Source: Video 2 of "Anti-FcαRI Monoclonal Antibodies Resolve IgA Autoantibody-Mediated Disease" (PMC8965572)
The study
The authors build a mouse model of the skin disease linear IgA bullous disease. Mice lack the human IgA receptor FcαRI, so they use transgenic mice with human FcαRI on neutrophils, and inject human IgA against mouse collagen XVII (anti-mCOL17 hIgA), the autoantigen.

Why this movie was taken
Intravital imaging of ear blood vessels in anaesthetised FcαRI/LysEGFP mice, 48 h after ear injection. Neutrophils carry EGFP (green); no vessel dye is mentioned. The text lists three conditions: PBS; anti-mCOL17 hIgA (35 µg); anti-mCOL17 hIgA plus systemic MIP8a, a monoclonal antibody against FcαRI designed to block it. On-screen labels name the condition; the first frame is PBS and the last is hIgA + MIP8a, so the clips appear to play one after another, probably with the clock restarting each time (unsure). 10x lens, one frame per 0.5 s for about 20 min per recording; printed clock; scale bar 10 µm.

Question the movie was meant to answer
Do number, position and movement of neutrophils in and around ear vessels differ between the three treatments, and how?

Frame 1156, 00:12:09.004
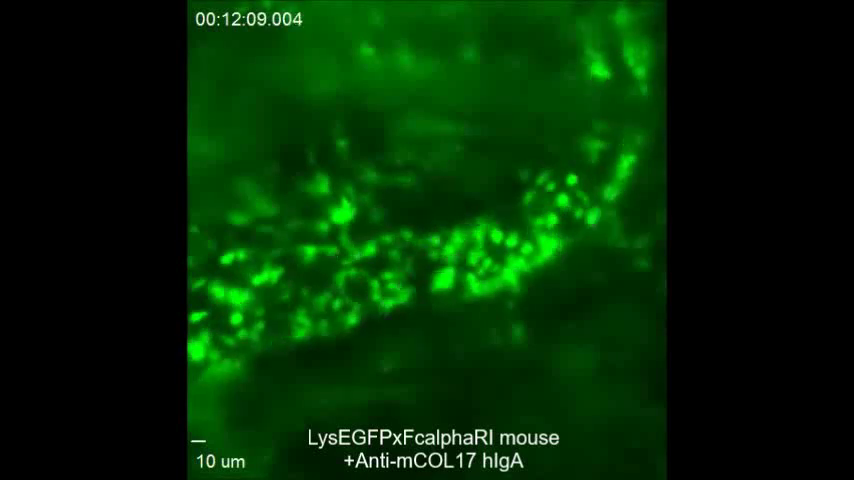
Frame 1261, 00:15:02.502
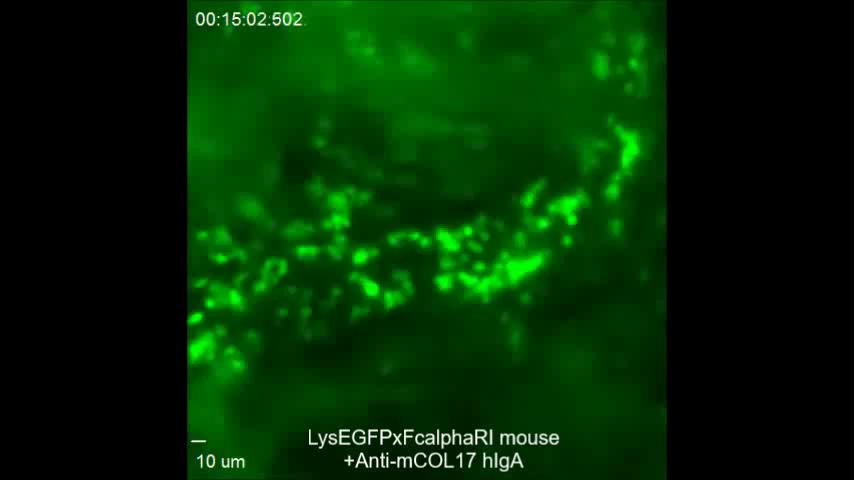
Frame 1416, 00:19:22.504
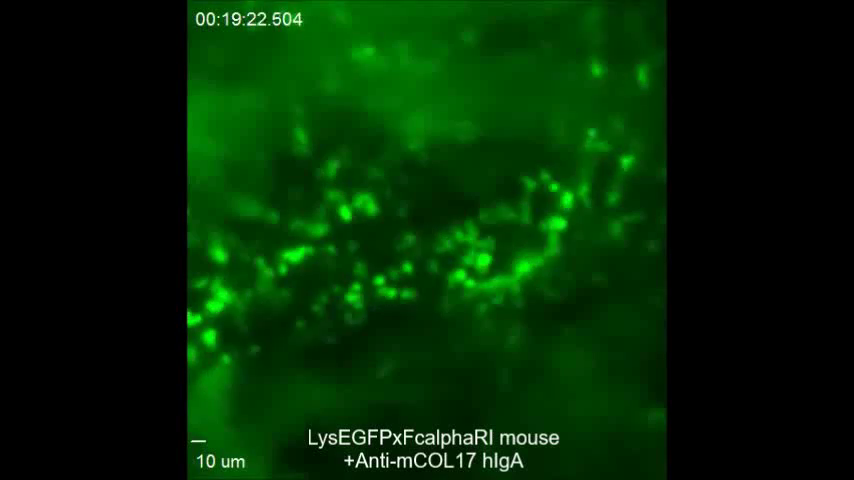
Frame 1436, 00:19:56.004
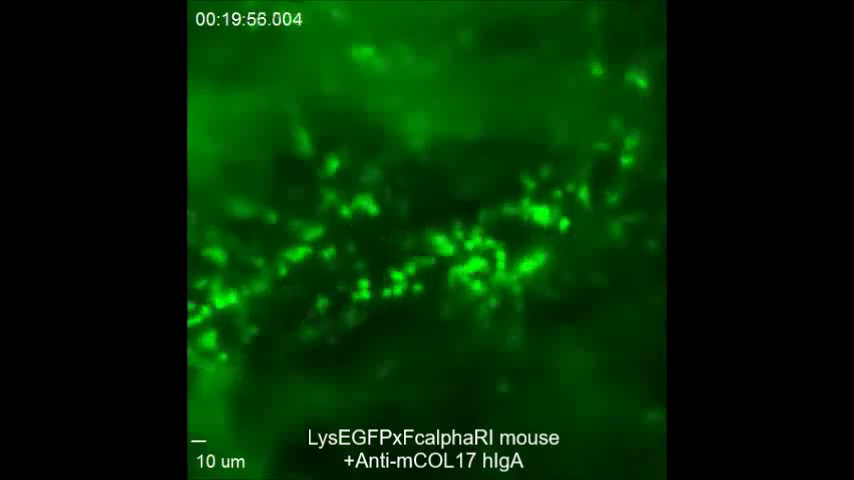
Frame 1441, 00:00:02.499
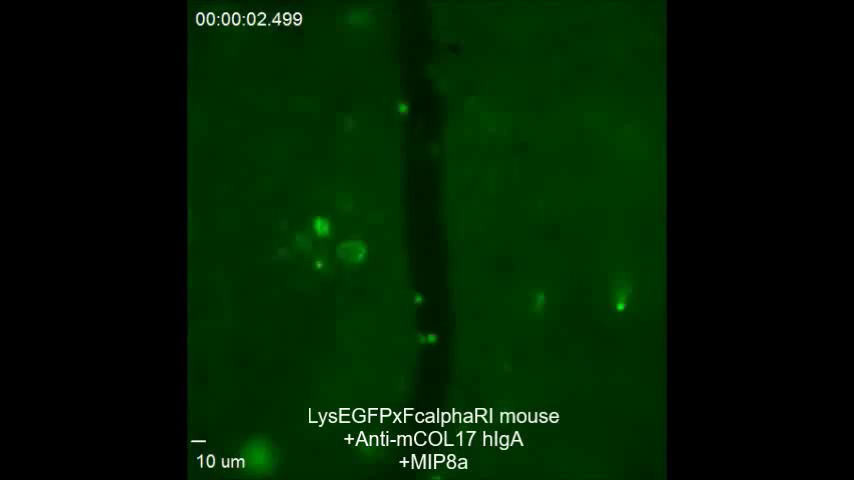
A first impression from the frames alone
A fringe of dim cell-sized bodies appears outside the adhesive band in the last minute. Seen: at 19:16, 19:22 and 19:56 the slim outer-wall band has several dim, rounded or finger-like bodies on its tissue side, roughly one cell diameter away. From about 4 to 11 minutes this border was mostly smooth and sharp, apart from the single candidate exiting cell. Inference: these could be neutrophils within or beyond the wall, so the thinning of the mass may partly be outward loss instead of shedding into flow. Alternatively, the focal plane now cuts the curved wall obliquely and shows out-of-focus adherent cells.

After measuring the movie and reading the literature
White cells leave one by one before the end
In one antibody-treated mouse ear, the dim fringe outside a crowded vessel bend built up over about 15 minutes rather than in the last minute, and at least two bright bodies (four if two faint ones are counted) moved out of the crowd at nearly the same point, which looks like ordinary white-cell exit from blood although the vessel wall itself was not marked.

What cannot be tested comes first. This clip has no wall label, no z-stack and no second FcaRI + IgA vessel, and only every fourth frame was available. True crossing of the wall is therefore inferred.

Neutrophils leave blood by sticking, squeezing through the wall and crawling away. The first reader saw a dim fringe outside a crowded vessel bend in the last minute and asked whether cells had crossed or the focal plane had merely cut the wall obliquely.

The bodies are there, but the timing is wrong. Spots just outside the bend rise from 0-0.8 per frame in the first five minutes to 1.2-2.0, then 2.4, 3.0, 3.7 and 4.9. Planted test spots were not found more easily late than early, so falling glare did not create the rise. Two very faint bodies were outside from the start.

Their history favours exit. A pushes out as a bright finger near frame 913 and separates. C follows at 1209. These two survive every detection threshold; B and D appear only at the two lenient ones. Along the whole outer wall, outward tracks near A's site are 2 of 4 at strict and 4 of 6 at moderate threshold. The kymograph shows successive streaks there and none at two neighbouring positions.

Several measurements count against a stronger claim. Inward tracks also occur (6, 2, 1 and 0 from lenient to strict), some as long as those of C and D, though mostly far from the wall. One faint early body moves toward A, so A's later path joins two tracks by eye. Other outward shifts, at x 484, 601 and 324, are near drift. The edge at x 490 retreats late, and a control stretch of wall also rises slightly at the end. Two of four starts close together is not rare, so a reused exit site is only possible, at about 35%. A hidden side branch is not excluded.

The linked idea, that thinning is partly outward loss, holds only as a small share: about five bodies against about 6600 px of bright area lost. The main route of loss is untested.

Nothing here shows receptor dependence: the receptor-negative IgA ear of Video 1 also has many cells outside its vessel, and the other two files are re-encodes.

The source paper already reports extravasation in this clip, with one arrow at this site in Figure 2A; Figures 1 and 6 are in vitro. Reused exit sites are well known: Hyun 2019 requires at least three successive neutrophils, which this site meets only if B or D is accepted. What remains is one vessel with a possible new example.

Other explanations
1) Oblique focal cut or defocused adherent cells (the reader's alternative): 15%. For: widefield 10x, rising haze, some late drift, dim bodies, edge at x 490 shifting late. Against: bodies emerge one at a time at separate times, edge at x 470 and 530 steady. It may explain E and the last-minute blur.
2) Fragments or uropod tails: 25-30% for B and D, lower for A and C. For: B trails a strand at 1185-1197. Against for A and C: compact, 7-9 um. A variant of exit.
3) Earlier tissue cells unmasked by falling glare: 5%. For: two faint bodies present at the start; one merges visually with A. Against: spike-in detection flat or falling.
4) Hidden side branch at the A-D site: 15%. For: A, the deeper body and the early faint bodies lie along one line. Against: no dark channel, slow motion, no branch in the authors' outline.
These overlap, so they do not sum to 100%.

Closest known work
Nearest opened: PMC6456621 Hyun 2019 (passages): intravital two-photon; a hotspot is at least three successive neutrophils at one site, one or two per 100 um of venule. Same: successive exits at one point. Differs: CXCL2/TNF/fMLP, 3D, wall layers resolved. By that rule this site qualifies only if faint B or D is accepted. PMC8965572 (source, opened): same clip, one arrowed exit. PMC9672103 (passages): exit hotspots near perivascular mast cells, often more than three neutrophils; labelled pericytes, TNF. PMC9606225 (passages): LysM-eGFP ear in anti-collagen VII IgG disease; dermal counts, no exit-site tracking in the passages read. Abstract openings only: PMC10431918, PMC13694715 (uropod detachment), PMC9827561, PMC8437435 (endothelial hotspots). PMC10111428 searched inside, no match. Left as new: at most a possible example under IgA autoantibody, in one vessel.

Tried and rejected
Last-minute onset: rejected. Rising detectability as the cause of the count: rejected by planted spots. Drift or moving wall: rejected at x 470 and 530, not at x 490, where the edge retreats late; at x 550 the edge jumps because the band thins. P = 0.001 for clustering: withdrawn as post hoc and replaced by whole-wall counts. Static tracks near x 563-590, y 355-364: compression-block edges. Threshold-2 ring counts: contaminated. Cross-condition counts first ran out of memory, redone; whole-field counts mix vessel and tissue cells and are not exit counts. Half-maximum sizes of B, D and early E (9-11 um) are inflated by neighbours. Video_3 and Video_4 as replicates: re-encodes.

